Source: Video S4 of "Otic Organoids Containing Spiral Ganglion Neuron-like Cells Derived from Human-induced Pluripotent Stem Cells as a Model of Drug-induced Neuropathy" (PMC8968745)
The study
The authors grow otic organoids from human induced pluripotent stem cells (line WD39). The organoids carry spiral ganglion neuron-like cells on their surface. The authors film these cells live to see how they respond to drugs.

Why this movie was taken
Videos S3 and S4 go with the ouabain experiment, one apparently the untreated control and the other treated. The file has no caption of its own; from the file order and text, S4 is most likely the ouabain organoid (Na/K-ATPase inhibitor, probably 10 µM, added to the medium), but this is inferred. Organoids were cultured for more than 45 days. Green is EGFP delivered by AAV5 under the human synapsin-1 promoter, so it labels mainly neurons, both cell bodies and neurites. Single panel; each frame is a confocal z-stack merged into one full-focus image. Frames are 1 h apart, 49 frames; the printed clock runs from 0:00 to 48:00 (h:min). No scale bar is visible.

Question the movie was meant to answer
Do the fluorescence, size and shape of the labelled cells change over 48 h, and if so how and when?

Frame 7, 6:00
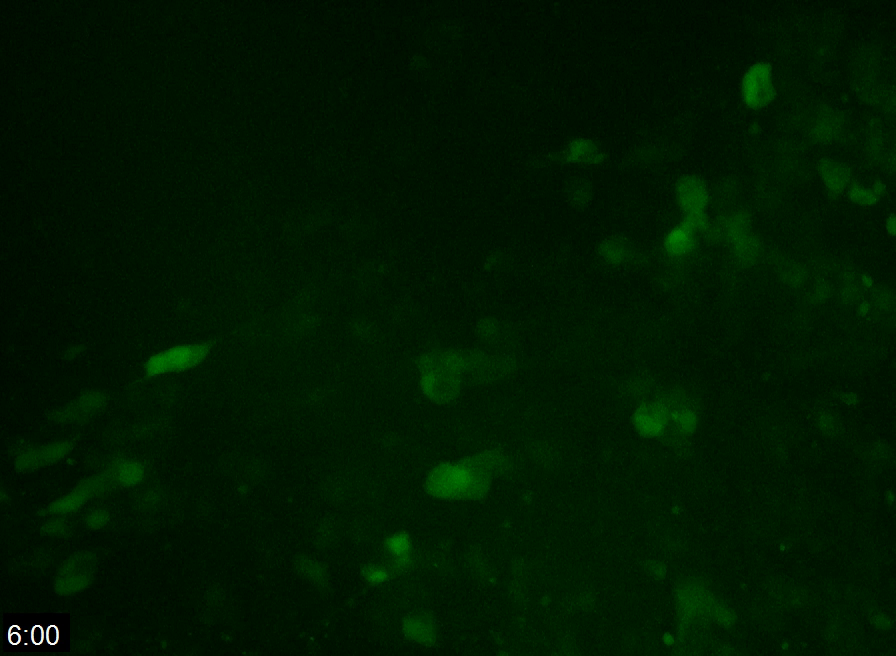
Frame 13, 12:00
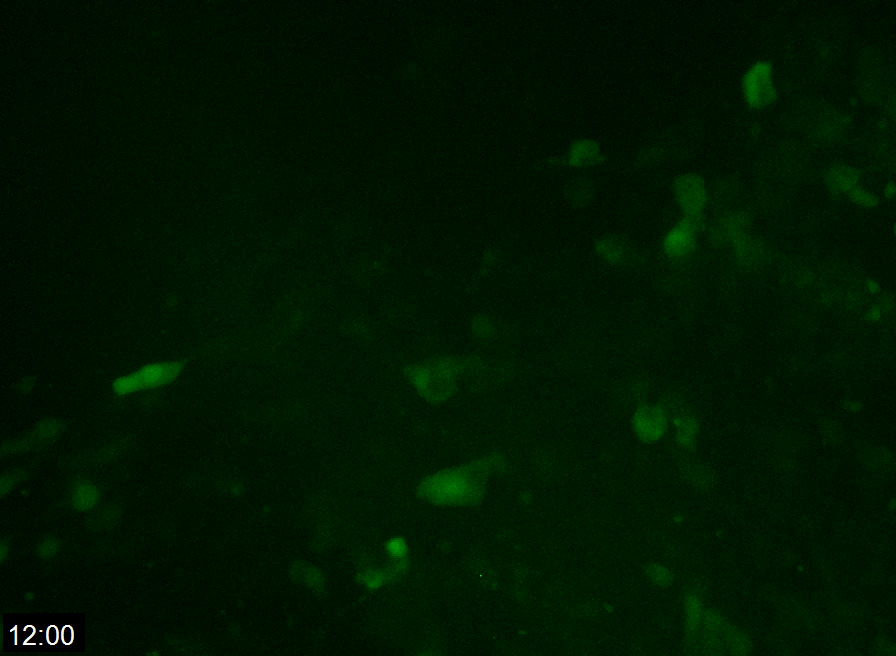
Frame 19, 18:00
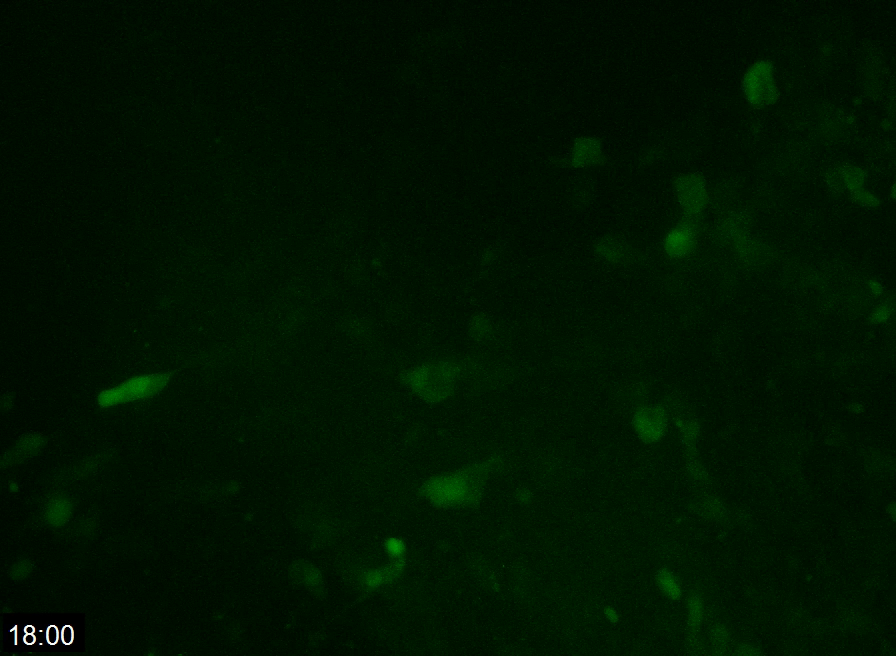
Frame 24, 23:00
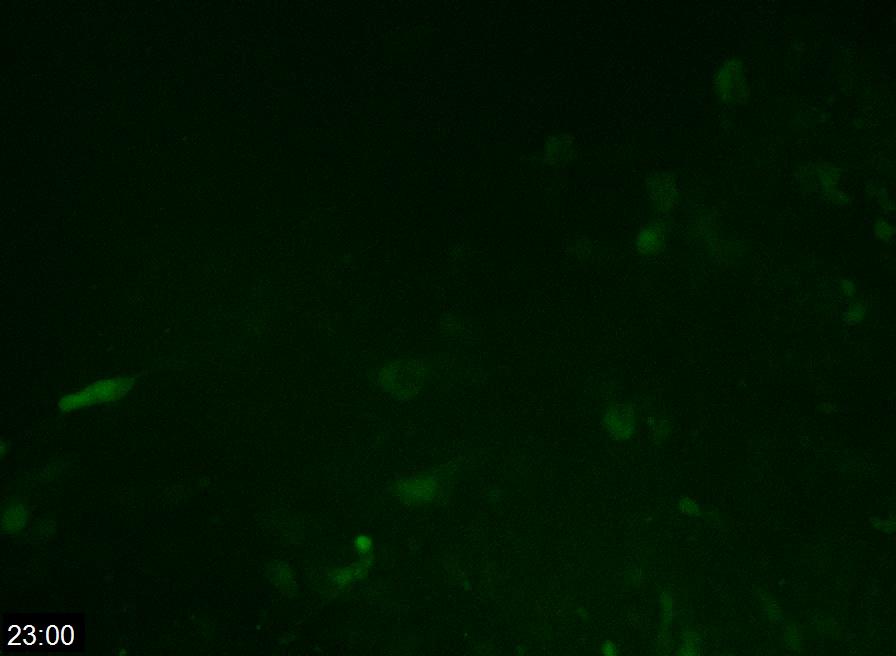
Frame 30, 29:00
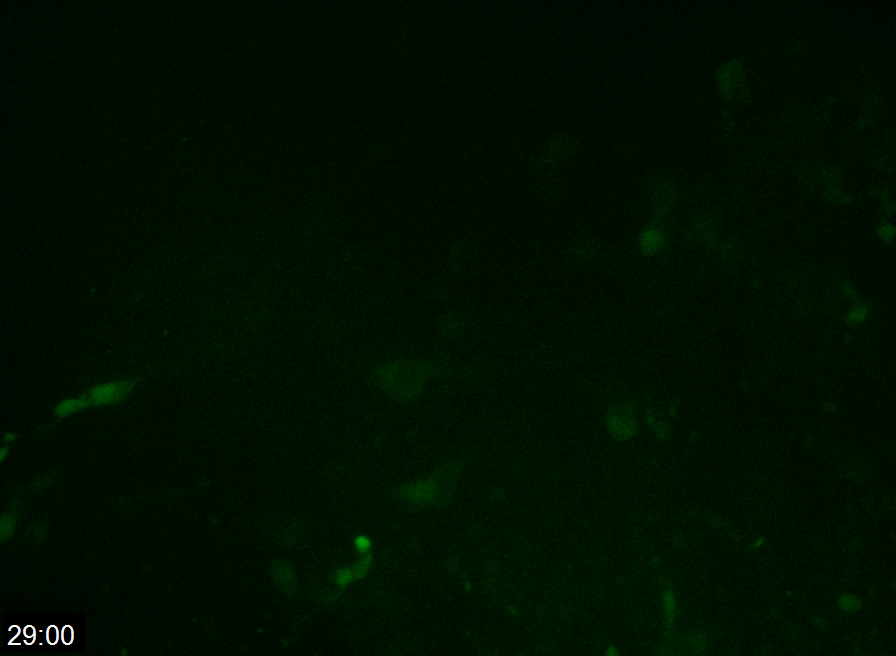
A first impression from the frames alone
Slow condensation of one labelled body that keeps its EGFP for more than a day. This body shrinks to about half its early diameter (measured in the notes) and becomes one of the brightest objects while most somata fade. Classical apoptotic shrinkage and fragmentation usually finish within hours; a smooth, roughly 35-hour shrinkage with retained soluble protein and no visible fragmentation is unusual. Prolonged potassium and water loss after pump block is one candidate. Slow dark-cell degeneration or a retracting neuronal lobe are others. Brightness alone would misclassify it as the healthiest cell.

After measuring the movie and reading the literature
One body in ouabain-treated tissue shrinks slowly, staying bright
In one movie of a human inner-ear organoid treated with ouabain, one round labelled body attached to a neuron appears to shrink over about 35 hours to half its width while getting brighter; whether it is a dying cell, and why it shrinks, is untested.

Cells whose sodium-potassium pump is blocked are expected to swell. The source paper reports this for three ouabain-treated neurons, which enlarge to about 1.7-fold by 6 h and then fade, and speaks of 'cell expansion rather than pyknosis'. One round body in the same movie behaves differently. It is 1 body in 1 ouabain movie, and the tests that would say what it is (z-stack, nuclear, membrane and caspase markers, potassium manipulation) cannot be run on this file.

The observation holds. The half-maximum area falls from 371 px at 5 h to 92 px at 41 h, width from 21 to 10 px, and peak rises from 80 to 155. The time constant is 14 h, so most of the loss is done by about 25 h. 'Keeps its EGFP' needs qualifying: 55-80% of the total remains, depending on the mask. The one reliably tracked comparator falls from peak 127 to 9.

The serious rival is focus, because refocusing also narrows and brightens an object at constant total. Against it, the nearby neurite keeps constant width over frames 11-22 while the body loses about 30% of its area, and the left neighbour does not shrink. Defocus would need about 6 px of blur and predicts an early peak of 56, with 79 observed. For it, neurite width and fitted edge blur do sharpen over the whole movie, and a bleaching allowance brings the prediction to about 67. I favour real shrinkage at about 70%, with focus possibly contributing.

Ouabain specificity is not shown. In cisplatin, two measured cells compact in about 2 h and 6-10 h. One untreated cell narrows to about half its area, and the automatic survey gave hits in both controls, unverified. Whether the body is a soma, a lobe or an attached dying neighbour cannot be told. Potassium loss is untested.

In print, the body appears unlabelled in the corner of the Fig. S8B 'Cell 2' strip from 6 to 48 h. Slow condensation of ganglion neurons in ouabain is known: 22%, 43% and 86% condensed at 24, 48 and 72 h in rat. Swelling followed by potassium-dependent volume loss is known in glioblastoma cells. What is left as new is one hourly trace of one human body that the paper's three-cell swelling summary does not cover. It is mainly a warning that brightness is not health.

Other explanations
1. Coming into focus or changing depth, about 20% as the main cause. For: conserved total with smaller width is also the signature of refocusing; fitted blur and neurite width both fall; with a bleaching allowance the peak gap is only about 67 against 79. Against: needs about 6 px of blur, neurite widening allows about 2.6 px; area falls while neurite width is constant. The body may lie at another depth than the neurite.
2. Ordinary apoptosis with fragmentation missed, about 20% as death mode. For: condensation; PMC3818842. Against: no fragments in 48 h; little or no cleaved caspase-3 rise in the paper (population data, not this body).
3. Retracting lobe or unmasking of an overlapped body, about 25%. For: three bodies overlap at frame 1 and separate by frame 6; a crescent keeps joining body and lobe. Can coexist with shrinkage.
4. Hybrid death with late potassium loss, about 20% as mechanism. For: PMC4190379. Against: untested; there volume returned only to its original size.
5. Non-specific culture or imaging stress, about 25% as cause. For: an untreated cell also narrows. Against: that cell does not end as a lasting bright sphere.

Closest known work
Nearest: PMC3818842 (opened, passages): rat cochlear explants in 50 µM ouabain; condensed spiral ganglion neurons rise to 22%, 43% and 86% at 24, 48 and 72 h; condensed or fragmented neurons are annexin V positive. Same: ouabain, ganglion neurons, condensation over days. Differs: rat, higher dose, fixed endpoints. Left as new: only one hourly trace of a single human body.
PMC4190379 (opened, passages): ouabain on human glioblastoma cells; swelling peaks at 3-6 h, volume returns to its original size, high external potassium prevents the late decrease. Differs: cell type, no shrinkage below baseline.
PMC8968745 (opened): same movie; reports swelling then fading; body visible but unmentioned in Fig. S8B.
PMC11127954 (found in search, not opened): Na/K-ATPase alpha-3-dependent neuronal autosis; a lead only.

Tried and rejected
Pure defocus: disfavoured, not excluded, and weaker once bleaching is allowed for. Saturation: none near the peak. Frame-24 jump as cause: trend continuous on both sides. First neurite-width fit locked onto the wrong line and was replaced by a check. Automatic survey: hits 3/19 in S4, 3/46 in S3, 12/44 in S5, 3/38 in S6. Taken at face value this speaks against ouabain specificity, since controls give hits too; some tracks jump from dim to bright objects (peak 20 to 221), so I use it neither for nor against rates. A check tracks of the paper's cells 1 and 2 were lost or unreliable and are not used.

